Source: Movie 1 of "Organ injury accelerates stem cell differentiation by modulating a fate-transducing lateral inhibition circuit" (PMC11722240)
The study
The authors film the midgut of living adult flies through a window cut in the dorsal cuticle, with or without feeding the gut-damaging toxin bleomycin, and follow Notch signalling in single cells as stem cell progeny differentiate.

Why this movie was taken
It is the healthy, wide-field example (label "Healthy - NRE>TransTimer"); a separate movie shows an injured gut. The fly is a 3-day-old adult female, fed 10% sucrose without bleomycin during imaging; the R4 midgut region is exposed. NRE-GAL4, a Notch-responsive driver, expresses TransTimer: a fast-folding, destabilised GFP (green; half-life about 2 h; active Notch signalling) and a slow-folding, stable RFP (magenta; half-life about 20 h; recent Notch signalling). Overlap looks white. Single panel, projected confocal stacks, drift-corrected. White lines outline the gut at the start only. Stacks were taken every 7.5 min; the file seems to hold fewer frames, so use the printed clock (0 to 20.50 h). Scale bar 50 µm.

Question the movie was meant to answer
In an uninjured gut, what do the green and magenta signals of individual cells do over about 20 hours?

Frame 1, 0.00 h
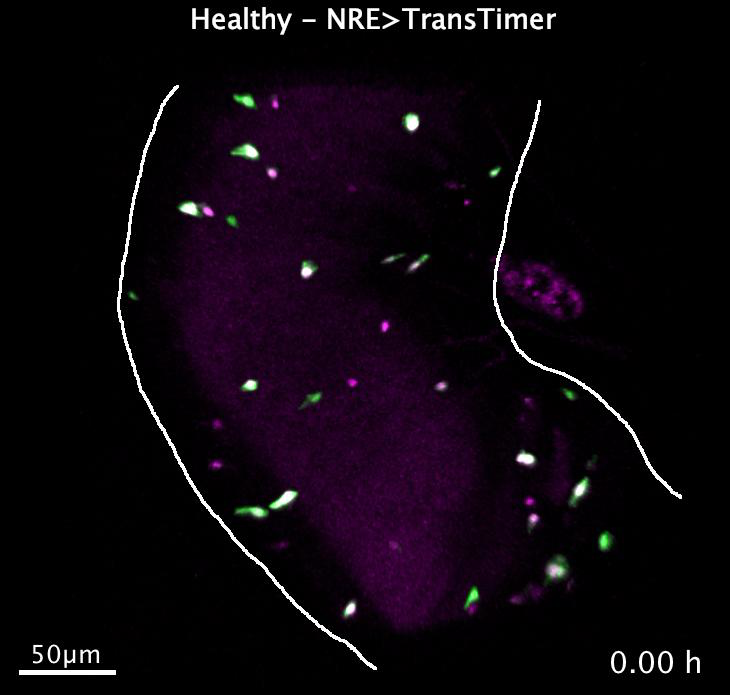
The adult fly midgut is an epithelium maintained by scattered intestinal stem cells lying beneath large, absorptive enterocytes. In established models, a stem cell displaying Delta activates Notch in its daughter. Sustained strong signalling commits that daughter as an enteroblast, which can wait before enlarging into an enterocyte; low signalling favours stem cell or enteroendocrine identity. TransTimer reads this history: GFP without RFP suggests recent onset, both together suggest continuing signalling, and RFP alone suggests Notch activity has dropped within roughly the past day. After onset GFP appears first, because the RFP matures in about 1.5 h and, with a 20 h half-life, keeps accumulating for many hours [PMC6660218]. GAL4 adds further lag. The experiment asks how individual cells move between these states without injury.

At the start, reporter-positive cells are sparse and out of step, as expected for slow, local turnover. Many carry both proteins, so Notch has probably been active for hours; a few carry mainly GFP, and other small cells mainly RFP, some with a trace of GFP (I call these RFP-only). Some double-positive cells sit beside an RFP-only cell, possibly sisters, though one frame cannot establish lineage. Several GFP-rich cells are small and angular or tapered, consistent with enteroblasts, while a few look rounder and larger, perhaps further along. The diffuse RFP-channel glow through the gut centre is probably luminal autofluorescence, not Notch history.

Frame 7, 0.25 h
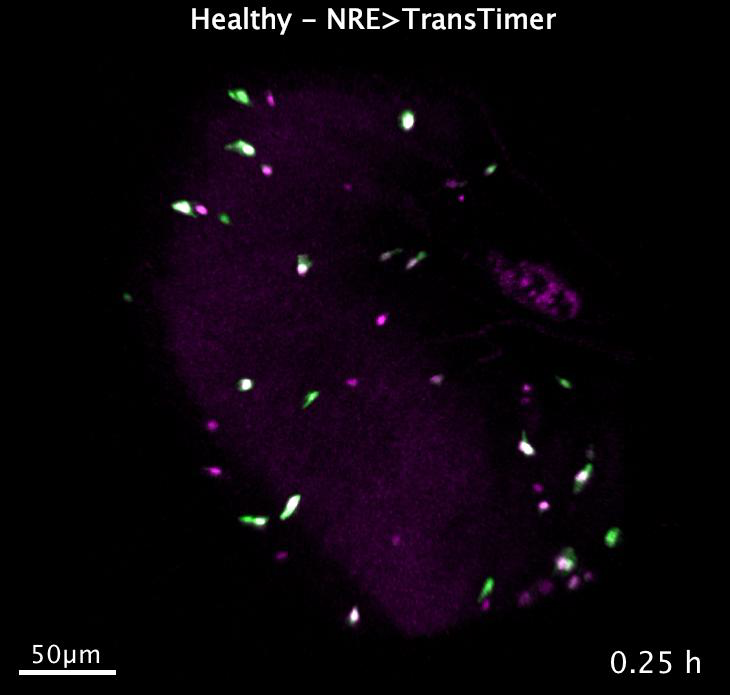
Over these 15 minutes no cell convincingly switches Notch state. GFP-rich, double-positive and RFP-only cells largely keep their identities, including the RFP-only cell beside a double-positive neighbour. That fits the reporter's limits: even if Notch shut off completely and synthesis stopped at once, a 2 h half-life would remove only about 8% of the GFP, and RFP would barely fall. Small brightness changes, such as the RFP-only cells showing more clearly near the gut's far end, are more safely read as focus or tissue tilt.

The living gut does move. Cells in different regions shift by different amounts and directions, so the wall is bending or stretching, probably through visceral muscle contraction, rather than each cell migrating. One compact double-positive cell now shows a thin GFP-filled process. Enteroblasts are known to extend protrusions, but rotation of the tissue could also have revealed it. RFP stays in the cell body, perhaps mainly the nucleus, while GFP reaches the periphery.

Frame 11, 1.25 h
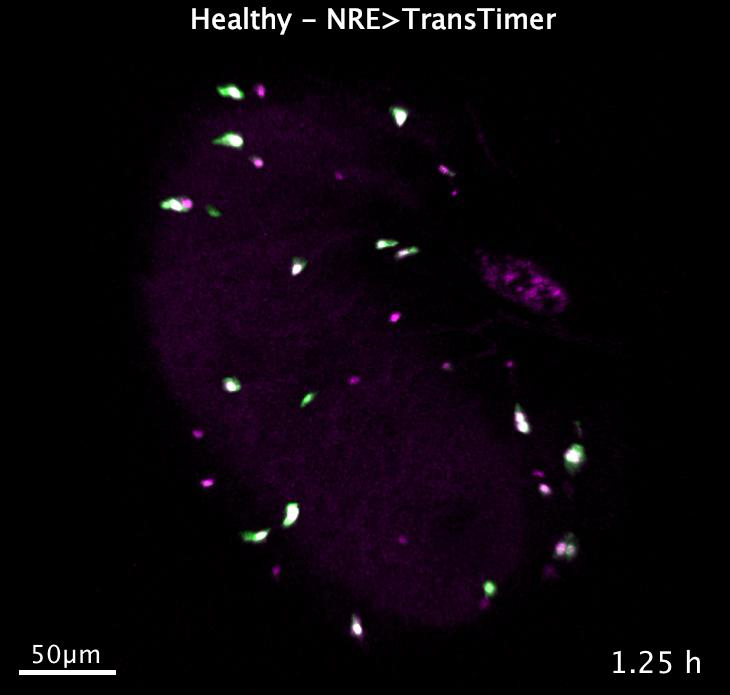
Most cells keep their Notch state through this hour, but a few change shape, contact or reporter balance. One GFP-rich cell beside an RFP-only neighbour, near the loop's far end, shortens steadily from a spindle to a compact sphere. It may be withdrawing its ends or rounding up, though no division is seen and the nearby wall is tilting, so an end-on view could look the same. Its RFP roughly doubles relative to its GFP, a first hint that Notch came on recently and RFP is catching up. Farther along, a double-positive cell and its RFP-only neighbour close from about 9 to 5 µm between centres in projection until they overlap. Contact would matter because Delta-Notch signalling is juxtacrine, but overlap in projection does not prove it, and in earlier live imaging contact between midgut siblings did not track real-time Notch reporter activity [PMC6277200].

Several GFP-rich cells at the gut margins vanish within 15 to 30 minutes, and one returns briefly before disappearing again. With Notch fully off, an hour would still leave about 70% of the GFP, so they probably left the imaged volume rather than switched off. The tapered double-positive cell now shows two RFP-rich lobes and a less distinct process, perhaps because two cells or nuclei overlap. This single view is insufficient evidence of division.

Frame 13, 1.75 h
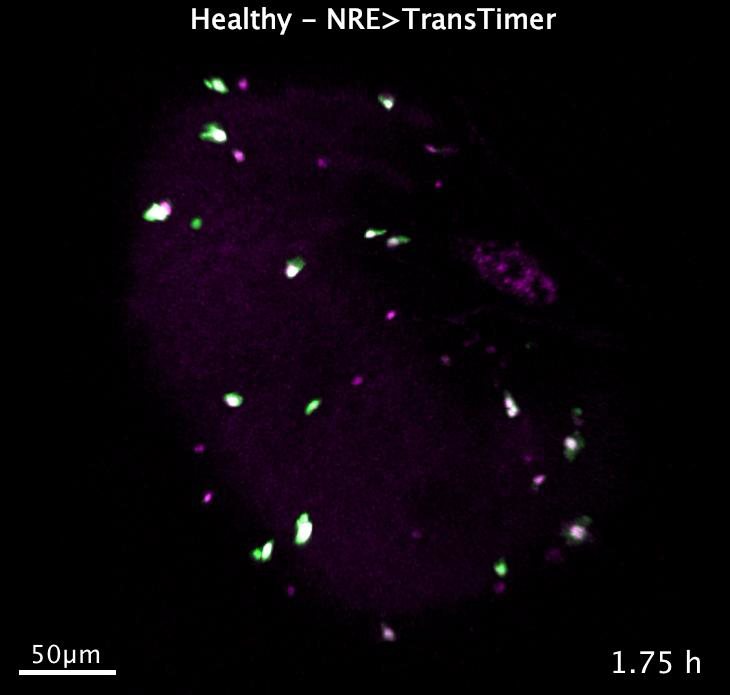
No cell clearly changes Notch state in this half hour, and the GFP-only, double-positive and RFP-only cells remain side by side. The most informative is the small GFP-only cell near the touching double-positive/RFP-only pair. It shortens into a compact, brighter spot but still shows no RFP. If its Notch response is newly on, slow-maturing RFP should follow over the next hours. For now, rounding or tilt could also have concentrated its GFP.

Along the same flank, a GFP-rich spindle becomes two-lobed, one lobe nearly free of RFP. It could be drawing in a process, or a neighbour may be coming into view; division is not established. Nearby cells brighten while several on the opposite side and at both ends dim, a regional pattern that suggests the wall is tilting rather than coordinated signalling.

The cell that rounded up earlier remains single, and the tapered cell's two RFP-rich lobes have not separated, so neither supports division yet.

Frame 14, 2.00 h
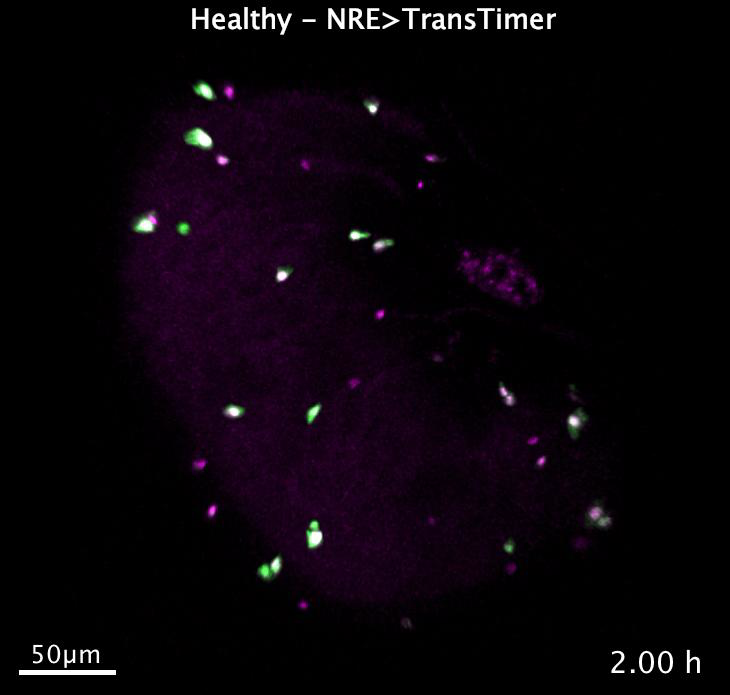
The epithelium keeps its mix of Notch states while the gut wall turns as a unit. Cells on opposite flanks move in opposite directions, which fits rotation of the organ, perhaps muscle-driven, better than cell migration. The GFP-only cell near the touching pair stays round, with no visible RFP. That is compatible with recent Notch onset, but 15 minutes is too short to test it.

The two-lobed cell on the flank now shows a larger, rounder GFP-only lobe beside its double-positive part. This makes a neighbouring cell likelier than a withdrawing process. If so, neighbours may be at different stages of Notch response, although no division was seen. The larger cell next to it also shows a distinct GFP-only knob, which could be a protrusion or another cell.

Elsewhere, a forked GFP-rich cell becomes a smooth teardrop, either by retracting a process or through the rotation. A GFP-rich cell at the far margin dims, probably by leaving focus, since its RFP-only neighbour also weakens slightly.

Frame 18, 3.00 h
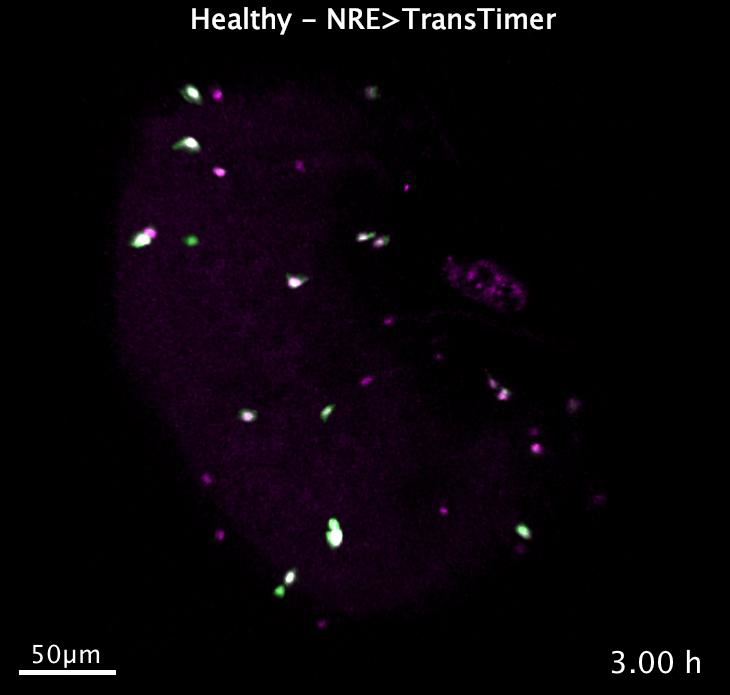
The two-lobed object on the flank now resolves into two cells, supporting the earlier suspicion. Over the hour a gap opens between the double-positive cell and its GFP-only neighbour, which still shows little RFP. They may be at different stages of Notch response, though kinship is unknown and wall tilt could have opened the gap. The isolated cell likewise shows at most a trace of RFP, as recent Notch onset would predict this early.

Cells are drifting in opposite directions. The GFP-rich cell that rounded up near the loop's far end now has a paler core: its RFP keeps rising relative to GFP while GFP holds, so RFP is accumulating under continuing signalling. The double-positive cell nearest the isolated cell moves the other way, losing GFP relative to RFP, which suggests weakening Notch. The teardrop-shaped cell becomes smaller and dimmer, but its two proteins fall together, so depth explains that better than signalling. The larger cell's GFP-rich knob grows and pales, possibly gaining RFP; overlap with the cell body is an alternative.

Two marginal cells lose nearly all their GFP between 2.50 and 2.75 h, far faster than a 2 h half-life permits, so they probably left the imaged volume.

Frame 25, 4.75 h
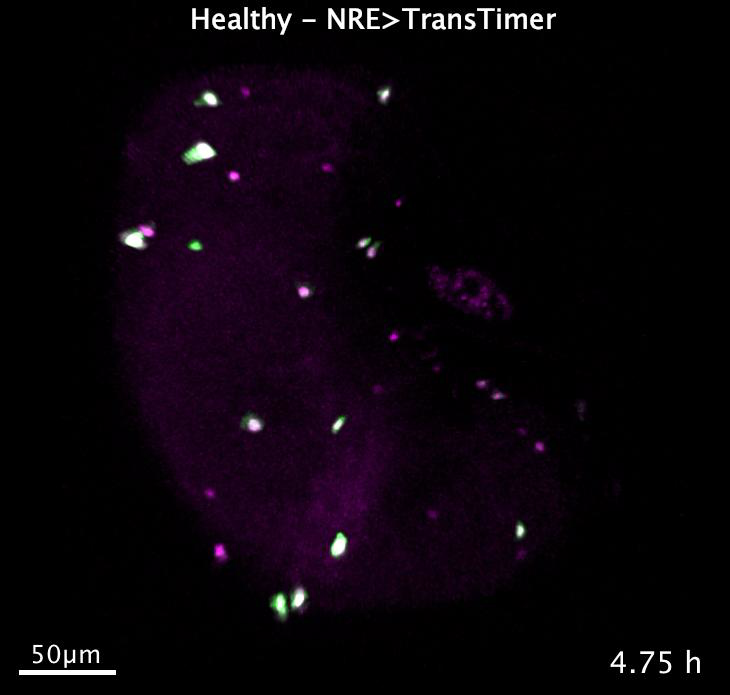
Individual cells continue to diverge in Notch history. In the separated flank pair, the formerly GFP-only cell gains a pale core: its RFP nearly triples while GFP rises less, as expected when slow-maturing RFP accumulates after recent onset. The isolated GFP-only cell starts along the same path. It dims near 3.75 h and recovers by 4.25 h, probably a focus change, but a weak RFP signal now accompanies its brighter GFP, which strengthens recent onset. With a 20 h half-life, RFP should build over many hours, so its faintness this early is no argument against onset.

The double-positive cell in the middle of the gut and another nearer the isolated cell drift the other way. Both still hold clear GFP, but their RFP now matches or exceeds it. Depth makes both flicker, yet the relative GFP loss fits weakening Notch.

The larger cell's GFP-rich knob shrinks stepwise into its body, by retraction or increasing overlap. It remains GFP-rich on the way, weakening the earlier suggestion that it was gaining RFP. Near one end, a spindle-like double-positive cell broadens, possibly spreading or enlarging, though tilt could contribute. The diffuse RFP-channel streak appearing by 4.25 h is probably shifting luminal content.

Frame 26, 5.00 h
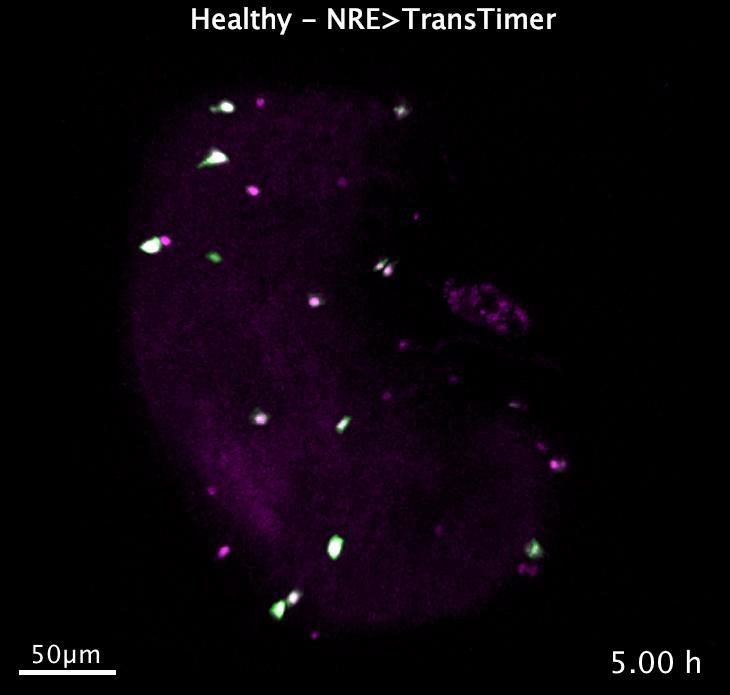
The gut wall and its contents move more in these 15 minutes than Notch signalling does. Cells at one end of the loop shift together by about 10 µm while those near the other flank barely move, fitting bending of the wall, probably by visceral muscle. The diffuse RFP-channel streak crosses to the opposite flank without any cells following, which supports luminal content rather than Notch history.

The double-positive cell that had broadened near one end is again narrow, drawn into a thin GFP-rich process. Such a quick reversal argues against the spreading or enlargement suggested at 4.75 h; its striped edge then suggests that movement during the scan smeared it. Enteroblasts are known to extend such processes, but one frame cannot show outgrowth.

The touching double-positive/RFP-only pair stays together with Notch states unchanged. The isolated cell dims and flattens, as it has before, and its weak RFP dims along with its GFP, so this is depth rather than signalling. The mid-gut cell keeps comparable amounts of both proteins, as it did before.

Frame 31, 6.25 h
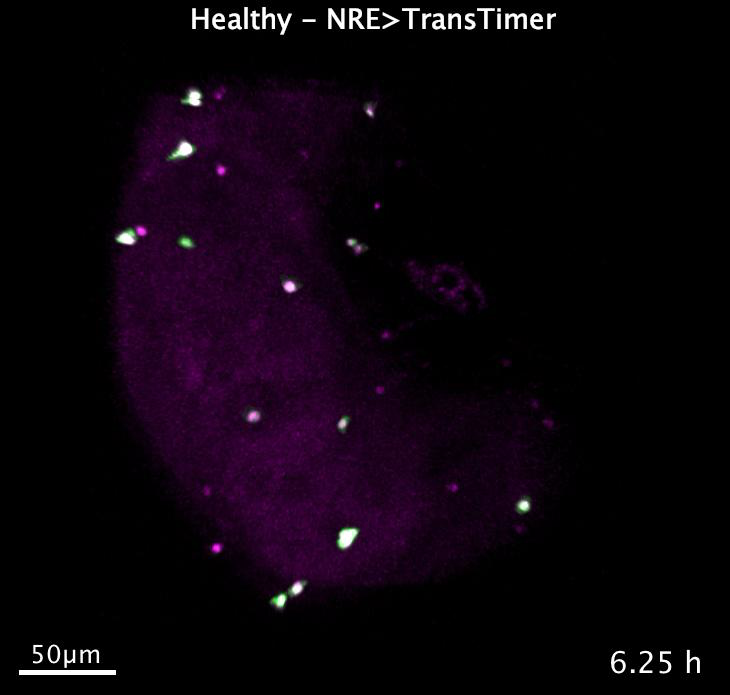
Notch states stay individually stable over this 75 minutes while the gut wall keeps moving. Most displacement comes after 5.75 h, when the loop's far end shifts inward together by roughly 20 µm. Its cells travel together while the flank pair barely moves, so bending or tilt, perhaps muscle-driven, fits better than migration.

The isolated cell brightens and lengthens at 5.75 h with a paler core, then looks compact again by 6.00 h. RFP lasts far too long to appear and vanish so fast, so the flicker is focus. Weak RFP is nonetheless present throughout, at about a third of the GFP signal compared with under a tenth in the first hour, consistent with slow accumulation after recent onset. The RFP-rich cell nearest it dims at 6.00 h and recovers while the mid-gut cell does the reverse, pointing to local depth changes.

The tapered double-positive cell keeps its GFP-filled process throughout, so this looks like a real cell extension. Dormant enteroblasts are oval, and thin protrusions mark their early activation [PMC6936859], so it may be beginning to differentiate. The touching pair stays together, with one partner still RFP-only. The uppermost cell looks two-lobed only at the end, which does not establish division.

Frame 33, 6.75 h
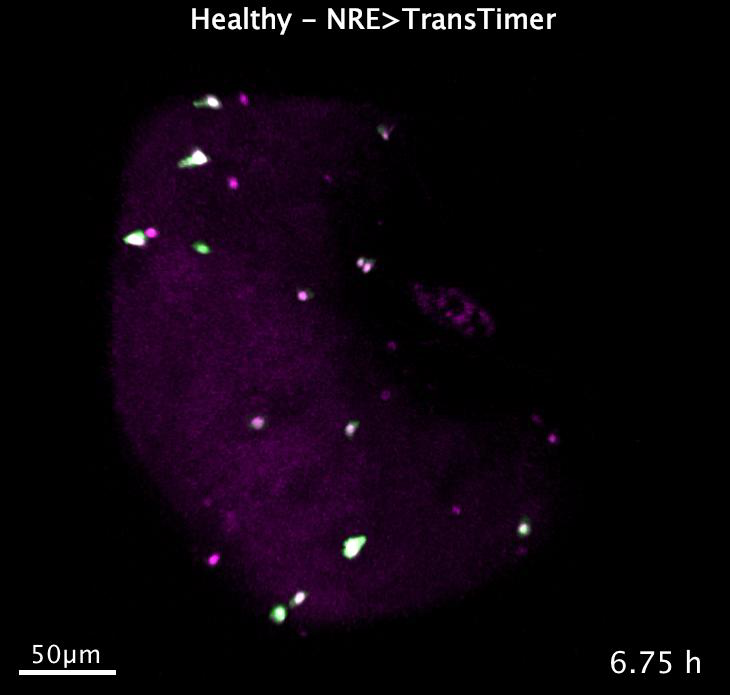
Notch histories hold steady over this half hour while the gut keeps deforming, and the uppermost cell's two-lobed look now argues against division. Its lobes merge into a broad shape by 6.50 h, then resolve into one double-positive body with a GFP-rich tail. A single cell changing orientation, or extending a process as enteroblasts are known to do, would fit; an overlapping neighbour moving apart or out of focus is also possible. The tapered cell below dims and recovers, keeping its process.

A small RFP-only cell on the inner curve all but disappears between 6.50 and 6.75 h, far too fast for RFP turnover, so it probably left the imaged volume. Cells at opposite ends of the loop shift by different amounts and directions, again fitting wall movement rather than migration.

The isolated cell stays dominated by GFP, with weak RFP at about a third of it. Half an hour is too short for that balance to move visibly, so the slow build-up neither stalls nor jumps. The touching pair separates slightly at 6.50 h, then meets again, one partner still RFP-only; any separation is too brief to suggest a change in signalling.

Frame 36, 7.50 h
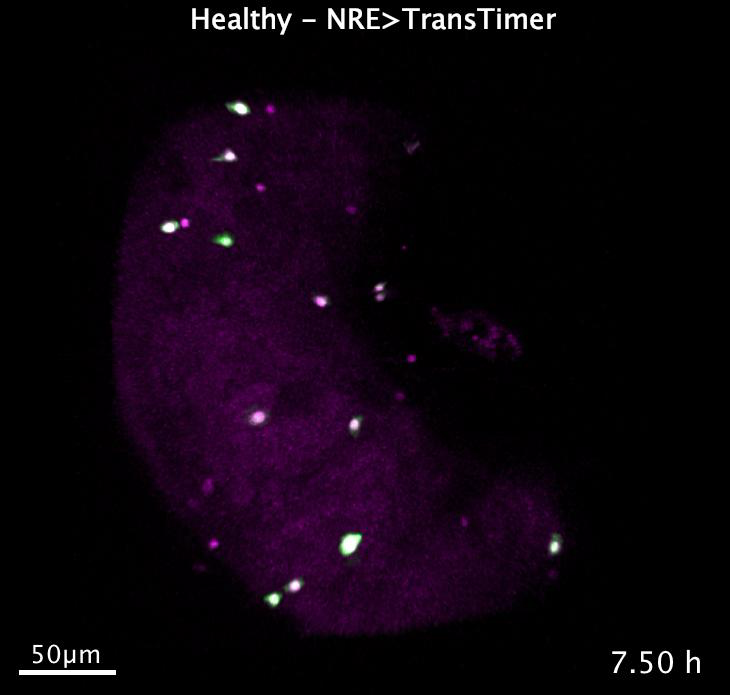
Notch histories stay stable over these 45 minutes while the gut wall deforms, mostly after 7.25 h. Cells of the upper limb shift together by roughly 15 µm while the separated flank pair barely moves, fitting bending, probably muscle-driven, rather than migration. The views at 7.00 and 7.25 h are effectively identical, so they are not independent samples.

On the inner curve, two adjoining double-positive bodies part by 7.00 h, and their axis turns by 7.50 h. Both are RFP-rich with some GFP, suggesting similar Notch histories. They may be sisters, but they were already distinct at the start, so this is not a witnessed division.

The tapered cell dims but keeps its process, while the uppermost cell's tail shortens, by retraction or tilt. The isolated cell brightens in both proteins and grows a short GFP-filled tail; its pale core shows that RFP is now clearly present. The lower mid-gut cell, a GFP-rich spindle at the start, now holds nearly as much RFP as GFP, so it too has been accumulating RFP. The mid-gut cell dims and recovers, and an RFP-only cell at the far end disappears, again too fast for protein turnover.

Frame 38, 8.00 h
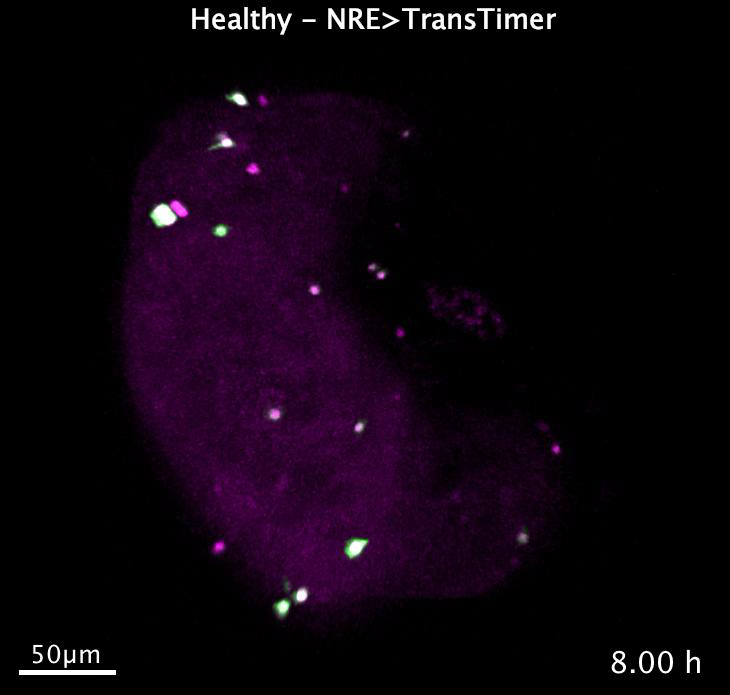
The double-positive/RFP-only pair changes abruptly while its Notch states hold. Between 7.75 and 8.00 h the double-positive cell goes from a small oval to a much larger, brighter block, and its RFP-only partner stretches into a short rod along their shared border. Enteroblasts do enlarge as they become enterocytes, but usually over many hours. Both cells changing at once suggests local tilt, a depth change or movement during the stack, although the nearby isolated cell stays round. Real growth would have to persist. The rod is not evidence of division: no second body separates.

The isolated cell loses its short tail by 7.75 h but keeps its pale core, with RFP at about 0.4 of its GFP. The tapered cell keeps its GFP-filled process, and the inner-curve pair rotates further without parting. At the loop's far end, RFP-only cells appear at the margin while a double-positive cell dims and shifts inward, fitting wall movement through the imaged volume rather than new signalling. The flank pair remains two cells, with a faint GFP-rich wisp beside it, either a process or a neighbour.

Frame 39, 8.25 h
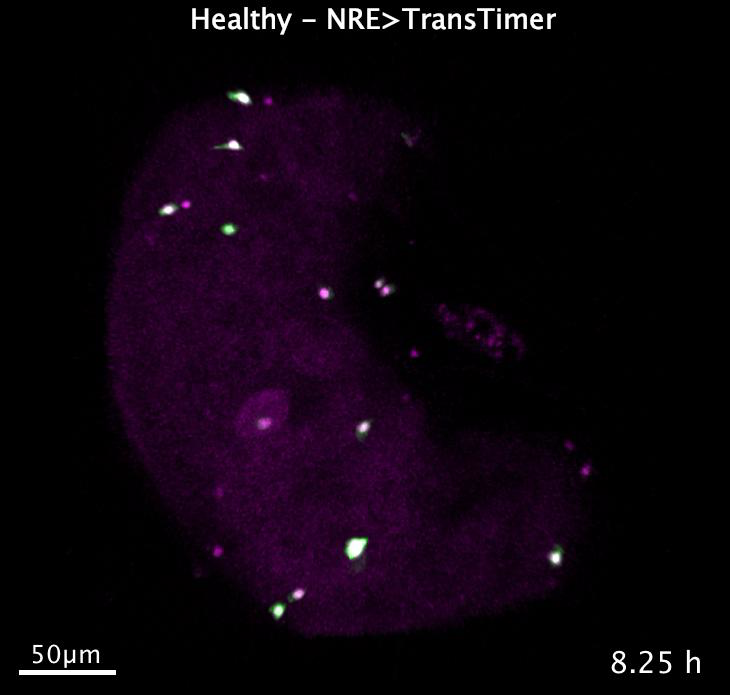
The touching pair was not growing. Within 15 minutes the double-positive cell returns to a small oval and its RFP-only partner from a rod to a dot, with a narrow gap between them. Enterocyte enlargement would not reverse this way, so the block and rod at 8.00 h were probably tissue movement during the stack, and the unchanged Notch states agree.

The gut itself changes shape. The outer wall bulges outward, while cells at the far end shift together by nearly 20 µm and the flank pair barely moves. Relaxing visceral muscle or luminal filling could do this. The far-end double-positive cell brightens as it moves, and an RFP-only cell below the tapered cell nearly vanishes, both better explained by depth than signalling.

An oval in the RFP channel, roughly 25 µm long, now stands out beside the mid-gut double-positive cell, which sits at its edge. It contains no GFP and was already dimly present half an hour earlier, so it is not a sudden change in Notch history. Luminal content is possible, and so is an enterocyte-sized cell with autofluorescence or residual RFP coming into focus. The isolated cell keeps its GFP-rich rim and pale core.

